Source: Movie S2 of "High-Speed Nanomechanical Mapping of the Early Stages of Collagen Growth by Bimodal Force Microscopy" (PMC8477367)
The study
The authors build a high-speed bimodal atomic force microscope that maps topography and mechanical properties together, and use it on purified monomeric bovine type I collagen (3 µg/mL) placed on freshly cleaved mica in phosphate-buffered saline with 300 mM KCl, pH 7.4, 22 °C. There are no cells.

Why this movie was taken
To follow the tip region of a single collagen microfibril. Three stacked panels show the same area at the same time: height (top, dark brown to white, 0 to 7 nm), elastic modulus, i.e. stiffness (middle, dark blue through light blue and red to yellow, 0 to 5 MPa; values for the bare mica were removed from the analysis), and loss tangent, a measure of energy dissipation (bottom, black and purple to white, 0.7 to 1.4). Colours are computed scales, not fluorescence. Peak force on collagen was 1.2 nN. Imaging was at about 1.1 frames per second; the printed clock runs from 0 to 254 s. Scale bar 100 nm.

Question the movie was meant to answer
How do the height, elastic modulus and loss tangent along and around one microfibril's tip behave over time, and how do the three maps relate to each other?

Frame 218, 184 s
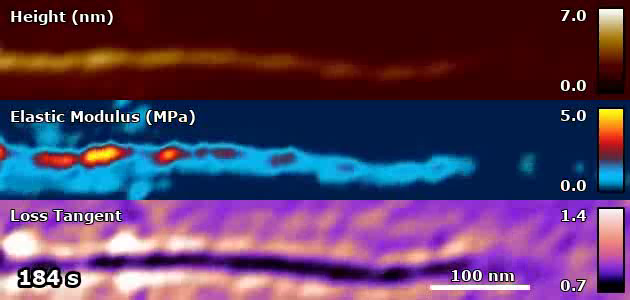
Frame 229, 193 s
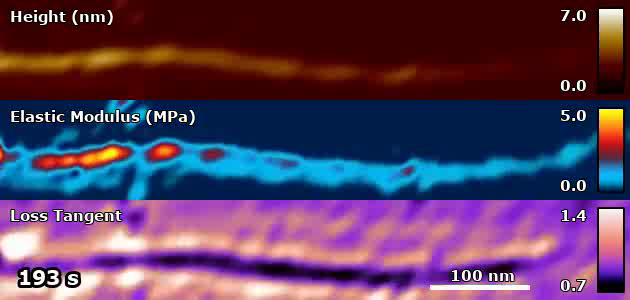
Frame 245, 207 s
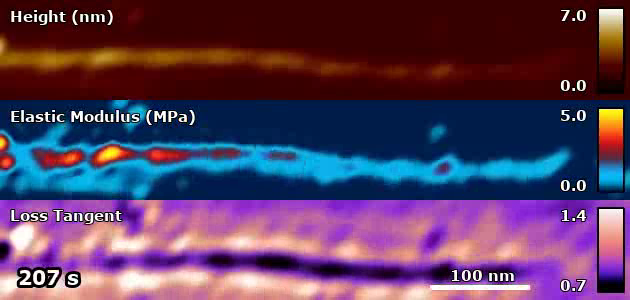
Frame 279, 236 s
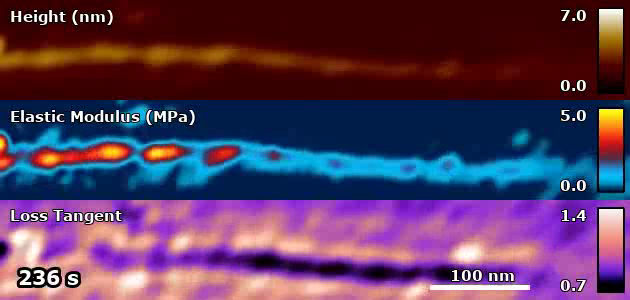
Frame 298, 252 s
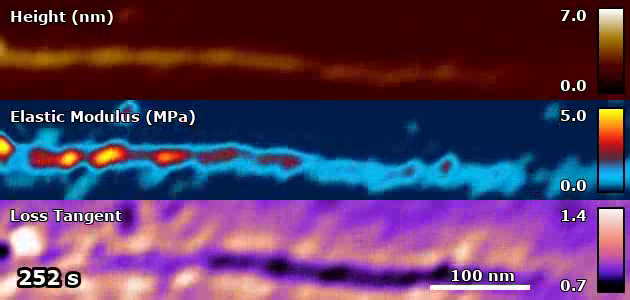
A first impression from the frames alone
The rear edge of the strongly low-loss segment moves toward the tip while stiffness behind it stays high. Frames: the deep low-loss axis begins roughly 90 nm along at 174-188 s and about 185-210 nm along by 217-224 s, then stays near 210 nm to 254 s. Stiff spots of 3-5 MPa persist behind this edge. Distal collagen near 1 MPa keeps the strong low-loss line, so a global change of probe is a poor explanation. Inference: collagen may pass through a low-loss state before reaching a stiffer, more dissipative one, so that a maturation boundary follows the tip. The rear begins to fade before the soft flank layer has fully gone, so layer loss may not be the only cause.

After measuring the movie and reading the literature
Rear of one collagen fibril loses dissipation contrast
In one growing collagen microfibril, the rear part within about 200 nm of the frame edge gradually stopped looking low-loss in the energy-dissipation map while staying stiff, but its high-loss edges faded as well, so the change is a local loss of contrast and not clear evidence of a maturation front.

The cause cannot be tested from this movie: raw phases, trace and retrace, other forces and a second fibril at this resolution are missing. What follows concerns one microfibril.

As collagen assembles on mica, the authors describe rising height and stiffness and falling loss tangent. The first reader saw an apparent exception: the strongly low-loss axis retreats from the rear of the fibril towards its tip while stiff spots remain behind.

The fade is real. Median axial loss tangent at 100-190 nm rises from 0.73 to 0.86 between 160-185 s and 225-254 s. The core rises by more than 0.05 in 9 of 9 ten-nanometre bins there, in 2 of 6 at 190-250 nm and in 0 of 17 further out; modulus is kept or raised in 8 of 9 rear bins. The unchanged distal fibril argues against a global probe change.

The moving edge is not established. Its reported start near 90 nm coincides with the right end of the printed clock, which covers the axis at x 18-95. Beyond the label, an edge at threshold 0.80 goes from about 147 to 205 nm over 195-225 s and then stalls, and its place depends on the threshold. Half-rise time across 11 bins does not depend significantly on position (Spearman 0.33, p = 0.32). A graded fade in place suffices; a small delay is not excluded.

Across the fibril, core and flanks converge. Both high-loss flanks fall by more than 0.05 in 8 of 9 rear bins and in 0 of 17 distal bins; the footprint mean falls in 8 of 9, though slightly also in 6 of 17 distal bins. The rear therefore loses contrast; a more dissipative collagen is not shown.

Height falls in 9 of 9 rear bins, and a soft lower layer at 100-145 nm vanishes between 170 and 210 s. Local restructuring or loss of loosely held collagen, altering tip contact, is my preferred inference. Evidence against it: the fade extends to 190-220 nm without height loss or a soft layer, at 145-190 nm the sparse layer goes before most of the rise, and height-and-modulus-matched samples still differ. A local measurement effect also remains possible.

In Movie S1, the only other loss-tangent film, the median falls on arrival and then stays flat for 128 s; small rises in subsets are well within pixel spread. It repeats in 0 of 1, at coarser resolution.

The paper does not discuss the change, but Fig. 2a displays it: the base of about the last four strips turns broken purple while modulus stays high. The nearest known result is thus the source itself. I judge this a plotted, uncommented local contrast change, with the maturation-front reading not supported.

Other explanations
(a) Maturation boundary following the tip, from a low-loss to a stiffer, more dissipative state. About 8%. For: axis loss rises with modulus kept, distal unchanged; threshold edge advances about 60 nm in 30 s. Against: half-rise time does not depend significantly on position; edge stalls near 205-211 nm; both flanks become less lossy in 8 of 9 bins; 0 of 1 in S1; opposite to the paper's stage trend.
(b) D-band gaps emerging in the loss map, as in Fig. 1b (gap 0.82, overlap 0.60). About 15%, as a contributor. For: late rear is beaded (s.d. 0.013 to 0.022); loss anticorrelates with modulus along the axis, r -0.62 early. Against: only -0.37 late, with the pattern displaced about 20 nm; stiff spots rise too; the microfibril table gives gaps LOWER loss (0.65) than overlaps (0.73).
(c) Global probe, setpoint or colour-scale change. About 5%. Against: distal core changed in 0 of 17 bins. Note that mica background moved slightly, 0.962 to 0.995 by 225-240 s and back to 0.961, while the distal axis stayed 0.73-0.74.
(d) Local scan, feedback or tip-geometry effect without any change of the collagen. About 20%. For: core and flanks converge together, as topography-linked contrast would. Against: height width within about 1.3 nm. Not testable from the movie.
(e) Frame-averaging blur: very unlikely, since modulus would fall as well.

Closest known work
PMC8477367 (opened), nearest: same experiment; Fig. 2a displays the fade; text reports only decreasing loss with assembly, and lossier gaps in ribbons. Left as new: only the description and numbers of a plotted, uncommented change in one fibril, including the joint fading of the flanks. PMC4222404 (opened, excerpts): bimodal tapping simulations on viscoelastic surfaces; direct relations between tapping observables and viscoelastic properties generally not developed; no collagen. PMC9642350 (opened, excerpts): adhesion differs between gap and overlap of collagen fibrils; not loss tangent, not growth. PMC12746377 (not opened, abstract opening only): Raman imaging of protofibrils. My 9 searches gave no other paper following loss tangent over time along a growing collagen fibril.

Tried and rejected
First kymograph with a wide axis search followed printed labels; replaced by a height-tracked axis at x 97-425. x < 95 on the loss axis abandoned because the clock covers it; left strip x 0-14 gave no trend (0.79, 0.83, 0.77, 0.79). Early comparison at x 78-95 (0.78-0.80) may touch the label; not used. Flank and soft-layer sigmoid times often sat at fit limits; not used for ordering. My early sigmoid fits hinted at a delay with distance; the position test did not bear it out. S1 single-tip tracking replaced by arrival-aligned pixels. Positive control: arrival alignment in the main movie recovers the known fall in loss after collagen arrives. The reader's remark that rear fading starts before the soft layer has gone is partly right: at x 100-145 loss creeps from 0.726 to 0.751 by 180 s with soft fraction still 0.47, but most of the rise comes later.

